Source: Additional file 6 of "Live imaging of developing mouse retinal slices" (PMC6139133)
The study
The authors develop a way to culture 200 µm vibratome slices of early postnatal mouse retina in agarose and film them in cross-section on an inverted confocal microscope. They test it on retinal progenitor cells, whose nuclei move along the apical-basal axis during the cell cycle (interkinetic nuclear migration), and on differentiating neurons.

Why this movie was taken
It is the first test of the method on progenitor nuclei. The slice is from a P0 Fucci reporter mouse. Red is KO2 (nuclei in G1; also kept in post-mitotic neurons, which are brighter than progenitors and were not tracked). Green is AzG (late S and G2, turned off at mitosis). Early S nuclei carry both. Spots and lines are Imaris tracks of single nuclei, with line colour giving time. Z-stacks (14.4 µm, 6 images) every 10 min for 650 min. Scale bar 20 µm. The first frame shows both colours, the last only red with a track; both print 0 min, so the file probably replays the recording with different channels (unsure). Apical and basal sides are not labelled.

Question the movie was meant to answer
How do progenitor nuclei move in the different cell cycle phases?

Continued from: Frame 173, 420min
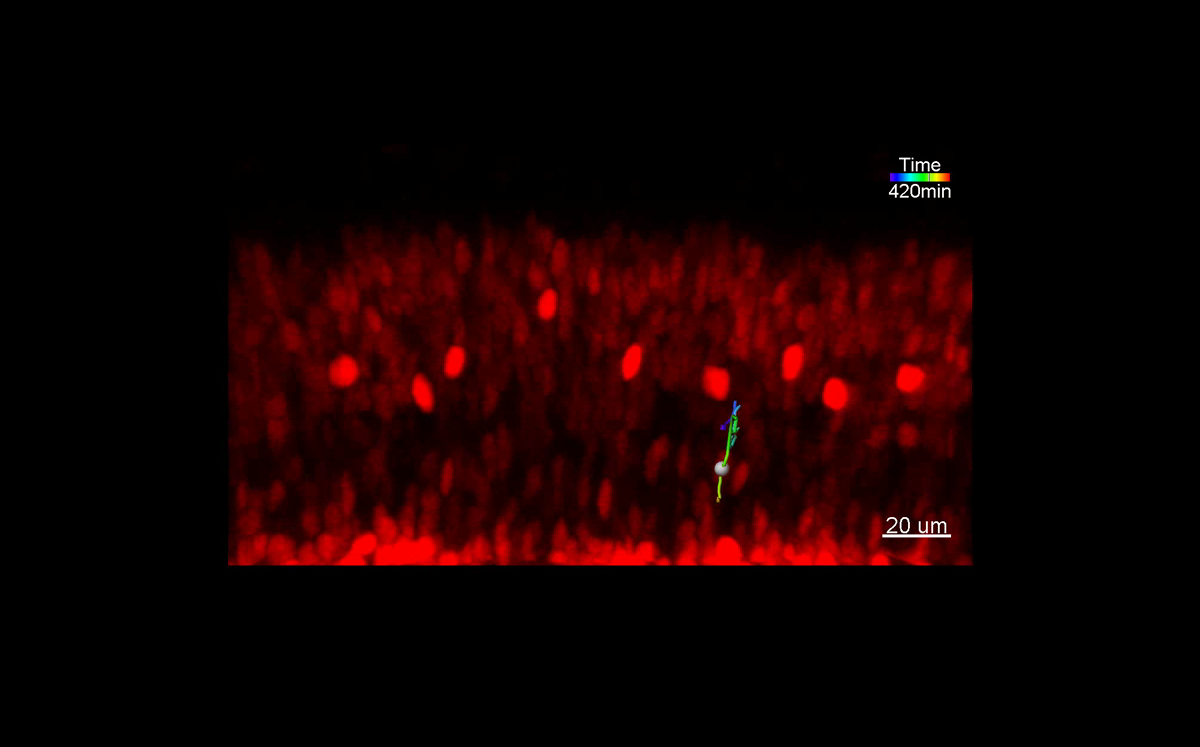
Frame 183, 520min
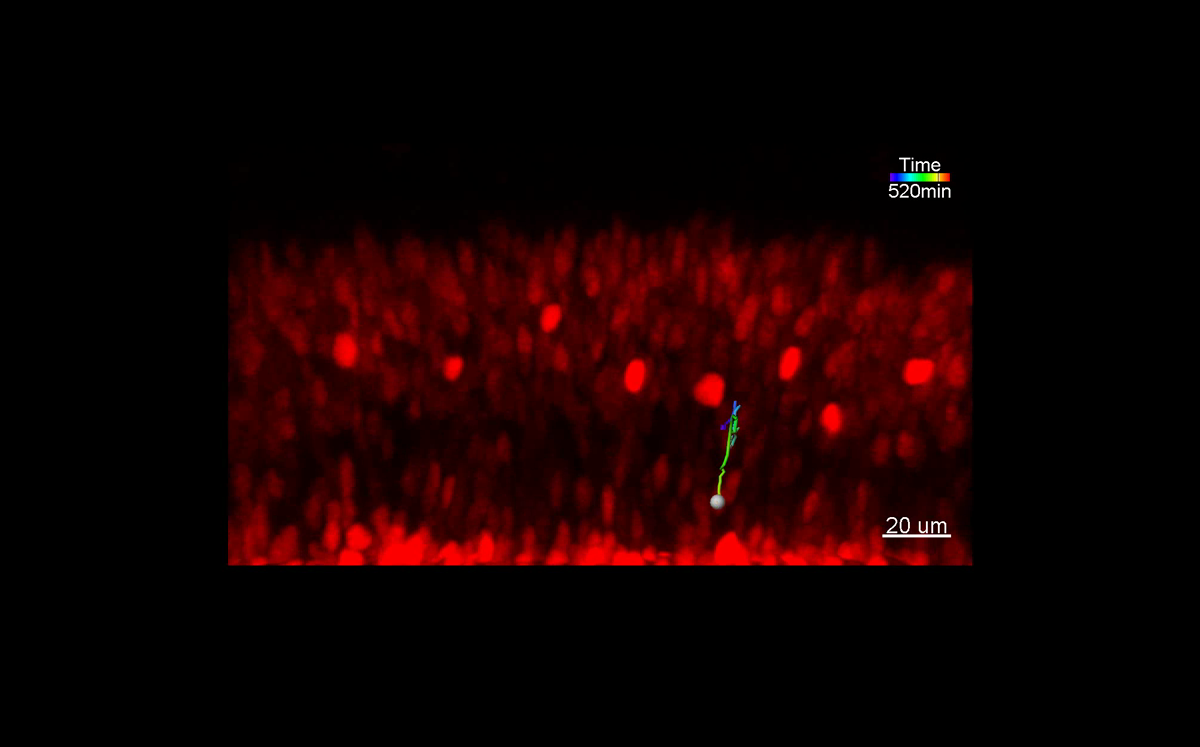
The tracked KO2 nucleus, presumably in a G1 progenitor, finishes its basal journey more slowly. It sinks about 9 µm from 420 to 490 min (roughly 0.13 µm/min, a third of its earlier peak), then stops just above the presumed amacrine band. The descent thus has a fast stage and a slow one. Slender KO2 nuclei nearby sink only about 1 to 4 µm, so bulk drift explains little of it. Gradual displacement by neighbours fits this second leg, and the bright neuronal band may limit further descent. The nucleus has reached the depth where S-phase nuclei gather, but KO2 alone cannot show S-phase entry.

The large KO2 neurons still move independently: one rises about 6 µm as it changes from broad to radially elongated, while another sinks about 9 µm after 470 min. The deeper of the paired neurons sinks, dims by 440 and is gone by 450. It is not the one that dimmed and came back earlier; that partner stays bright. But the partner's return shows that these neurons can move out of the imaged volume, so leaving is more likely than death here too.

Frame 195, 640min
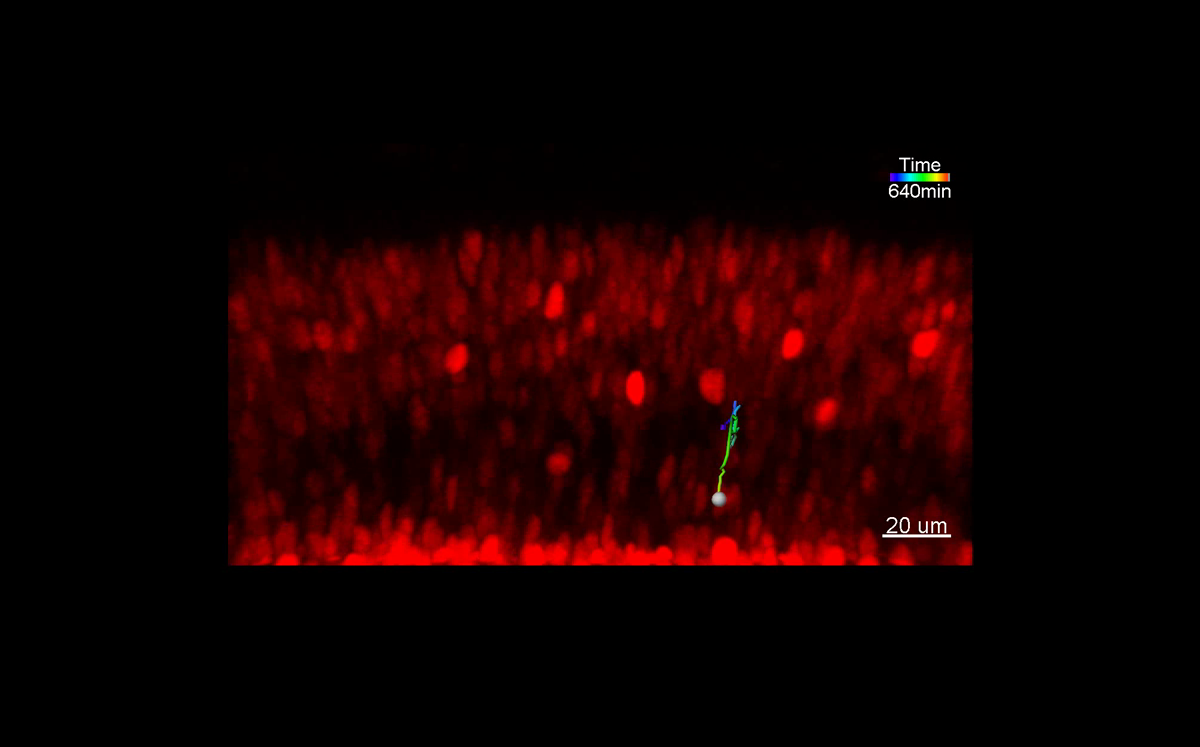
The tracked KO2 nucleus, presumably in a G1 progenitor, has parked just above the presumed amacrine band, wavering by only 1 to 2 µm over 120 min. This dwell fits an S-phase position, but persistent KO2 gives no sign of advance into late S.

A rounded, fairly bright KO2 nucleus leaves the band's upper edge after 600 min and climbs about 19 µm by 640 (0.5 µm/min). In other vertebrate retinas, horizontal cells overshoot basally, then return apically to their layer (PMC8356022), so this may be a late arrival; an early-S progenitor is possible without AzG. Another rounded KO2 nucleus appears from 570 to 610 min, about 7 µm deeper than where one of the paired neurons vanished, then fades. It may be that neuron passing through the imaged volume again.

Large KO2 neurons keep repositioning. The most apical ends about 5 µm higher and another about 8 µm higher, although local tissue lifting may contribute. One neuron sinks about 6 µm, then partly rebounds; another fades and disappears, probably leaving the imaged volume.

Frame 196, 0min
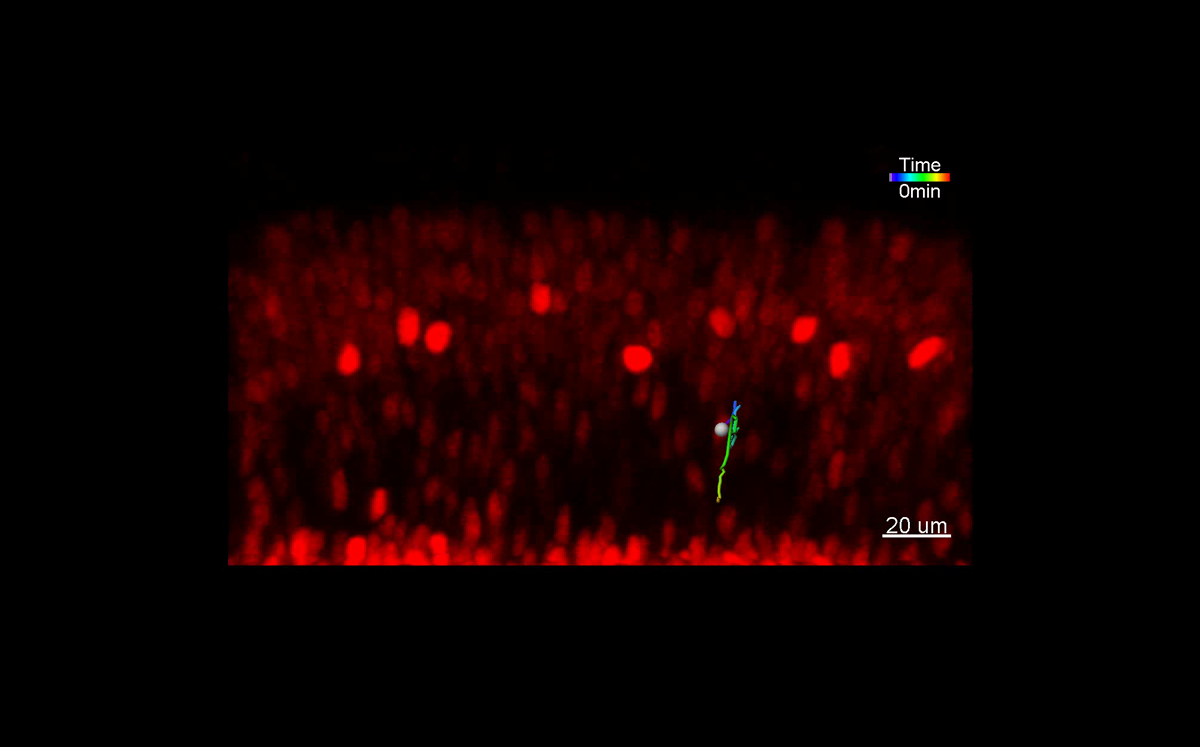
The return of the tracked KO2 nucleus to mid-depth is the recording restarting, not apical movement. With the endpoints side by side, this presumed G1 progenitor ends about 21 µm more basal. The exposed track tip is orange, with later colours stacked where the nucleus parked. The example AzG nucleus instead climbed about 85 µm, so the movie favours persistent apical transport in G2 and a wandering, partly fast basal return in G1, probably with passive displacement. One KO2 track cannot establish that rule.

KO2 in the apical half is dimmer at the start than at 640 min. New G1 daughters or newborn photoreceptors probably accumulate there as AzG nuclei arrive to divide, though reporter maturation or focus could contribute. Some large KO2 neurons end roughly 8 to 19 µm deeper while others barely change, if identities hold. The apical edge also sits about 5 µm lower at the end, so tissue settling may explain a small part of these basal shifts.

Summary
The P0 retina is a pseudostratified epithelium in which progenitor nuclei shuttle between a deep S-phase zone and the presumed apical surface, where they divide. At 0 min, AzG-positive late S/G2 nuclei crowd the deeper half, above a KO2-bright band that is probably amacrine neurons. They then leave one by one, pausing or creeping before running apically. The tracked AzG nucleus dawdles until about 180 min, moves in bursts, sprints from 300 min at about 0.6 µm/min and later about 1 µm/min, and reaches the edge by 360 to 370, some 85 µm above its start. It rounds at 380 and has lost its AzG by 390, as expected at mitosis. Other AzG cells do the same, though daughters are never clearly resolved and some AzG nuclei vanish short of the edge. The tracked KO2 nucleus, presumably in G1, wanders until 360 min, drops 16 µm by 420 and another 9 µm by 490, then parks above the band. Meanwhile, large KO2 neurons, probably horizontal cells, shift locally. By 640 min, few AzG nuclei remain deep.

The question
The movie answers partly. It clearly shows that late S/G2 nuclei move apically in long, directed but interrupted runs: of about 130 AzG-only nuclei followed for an hour or more, three quarters end more apical (median about 0.07 µm/min). G1 is less certain. The KO2 replay follows one nucleus, which wanders, then descends between 360 and 490 min at up to about 0.45 µm/min, ending about 21 µm deeper. Among some 230 dim KO2 tracks, about half drift basally and a fifth apically, at a median of only 0.02 µm/min. Part of that is tissue settling (about 5 µm at the apical edge), and young neurons are included. Peak speeds overlap, so net direction and persistence separate the phases better. This resembles zebrafish retina, where motion is stochastic except for the rapid run before mitosis (PMC2791877). AzG cannot time G2 entry, early S was not followed reliably, and no motor was tested.

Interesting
1. Neighbouring AzG nuclei start their runs hours apart. One may cover 24 µm in a final 10 min step, but its identity across that step is uncertain. A cell-intrinsic G2 switch is likely (moderate confidence); crowding could set the pauses, as proposed in mouse telencephalon (PMC11659106). A PCNA reporter would time G2 entry, and acute CDK1, myosin II or dynein inhibition would test the driver. Myosin II drives the run in zebrafish retina (PMC2791877), while dynein moves postmitotic mouse photoreceptor nuclei apically (PMC8356022), so mouse progenitors could use either.

2. The deep AzG pool thins throughout: about 29 bright deep nuclei at 0 min, 18 at 300, 10 at 480 and 4 or fewer from 540. Progenitors may be leaving the cycle or entering S phase more slowly in culture (thinning: sure; cause: low confidence). Bleaching is a weak explanation, since the remaining nuclei are the brightest. EdU pulses at several culture ages, compared with in vivo retina and sparsely imaged slices, would help separate these.

3. Large KO2 neurons rise, sink and change shape independently, and a KO2 nucleus leaves the amacrine band after 600 min, climbing about 19 µm. Horizontal cells may still be finding their layer (movement: sure; identity: likely but unproven). The row lies about 40 µm below the apical edge, close to the depth of labelled P2 horizontal cells from the same study. Lim1 or Prox1 staining after imaging, or a horizontal-cell reporter, would test this.

